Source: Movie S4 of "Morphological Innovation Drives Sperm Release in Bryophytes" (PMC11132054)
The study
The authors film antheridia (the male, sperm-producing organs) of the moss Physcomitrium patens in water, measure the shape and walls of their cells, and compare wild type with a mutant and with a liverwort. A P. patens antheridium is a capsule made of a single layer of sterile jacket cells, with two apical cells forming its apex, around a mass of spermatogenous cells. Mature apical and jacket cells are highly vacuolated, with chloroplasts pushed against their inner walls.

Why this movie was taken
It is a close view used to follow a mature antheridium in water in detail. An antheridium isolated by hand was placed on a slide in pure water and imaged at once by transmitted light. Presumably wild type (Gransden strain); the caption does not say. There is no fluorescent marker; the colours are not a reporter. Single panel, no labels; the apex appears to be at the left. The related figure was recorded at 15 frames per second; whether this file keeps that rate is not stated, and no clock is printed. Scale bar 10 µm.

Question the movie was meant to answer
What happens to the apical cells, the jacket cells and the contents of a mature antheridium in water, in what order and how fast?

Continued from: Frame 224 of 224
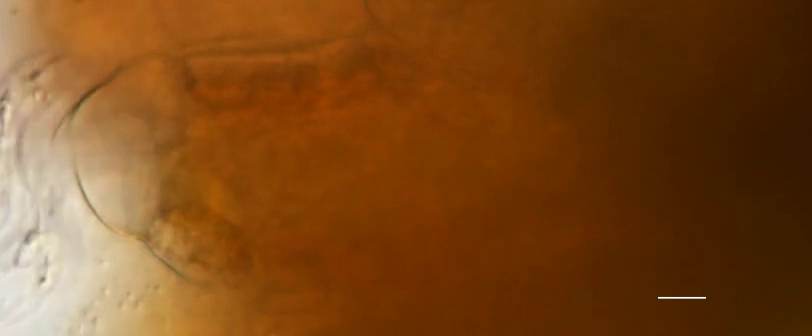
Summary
A moss antheridium seals its sperm mass behind turgid, vacuolated tip cells, and this one opens in stages. Times assume 15 frames per second and count from the start of the movie. The tip holds without visible swelling for about 3.3 s. The smaller of two cells sharing the tip dome, probably the second apical cell, then collapses within one frame. The larger apical cell follows at about 6.2 s, and its outer wall draws in by 0.2–0.3 µm as its turgor is lost. Neither spills visibly into the water, so both probably burst inward.

The apical protoplast then shrinks over several seconds, leaving the outer wall as the seal. From about 9.5 s that wall creeps outward by nearly 2 µm, speeding up, although the cells behind it have failed; capsule pressure is the likeliest driver. It bursts at about 12.9 s. The tip recoils by about 4 µm in one frame, the jacket draws in by about 1.5 µm on the burst-cell side, and contents flow out, carrying the apical remnant with them. Outflow continues after most recoil ends and lasts to the end of the movie at about 14.9 s. The opposite flanking jacket cell stays domed throughout.

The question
Partly answered. The order at the tip is clear: first cell collapse (frames 49–50), larger apical-cell collapse (93–94), shrinkage of its protoplast (94–164), outward creep of the outer wall (about 144–193), rupture (193–194) and discharge (194–224). Each abrupt step takes one frame or less. The intervals are about 2.9 s and 6.7 s, if the file keeps 15 frames per second.

The inner-wall breaches are inferred, not resolved, and calling the first cell apical rests on its place in the dome. The visible jacket cells survive, but most of the jacket is obscured, so its contribution to expulsion remains open. The contents leave as a stream and clumps; a late refractile mass could contain sperm, but no individual or swimming sperm can be recognised.

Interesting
1. *The dead tip inflates before it bursts (frames 144–194).* The outer wall may act as a pressure-loaded lid after its cells fail. Recoil of both tip and jacket at rupture suggests that the whole capsule was loaded, in line with earlier descriptions of pressurised ripe antheridia (PMC5424408). I am confident of the bulging and recoil and moderately confident of the cause. Graded external osmoticum after the second collapse should slow or stop inflation if water uptake drives it.

2. *The two tip cells fail while the adjacent jacket cell survives (frames 50, 94, 224).* This suggests that apical cells have weaker inner walls than jacket cells. I am confident of the difference but unsure of its cause. Three-dimensional imaging with wall stains and a membrane marker could identify the cells and locate any inner breaches.

3. *Outflow outlasts the main recoil (frames 195–224).* Swelling matrix or jacket turgor could sustain it, though drifting material may overstate its duration. I am moderately confident. Tracer beads at the pore, with laser ablation of jacket cells, could separate these drives; transferring freshly released contents between osmotica would test swelling.

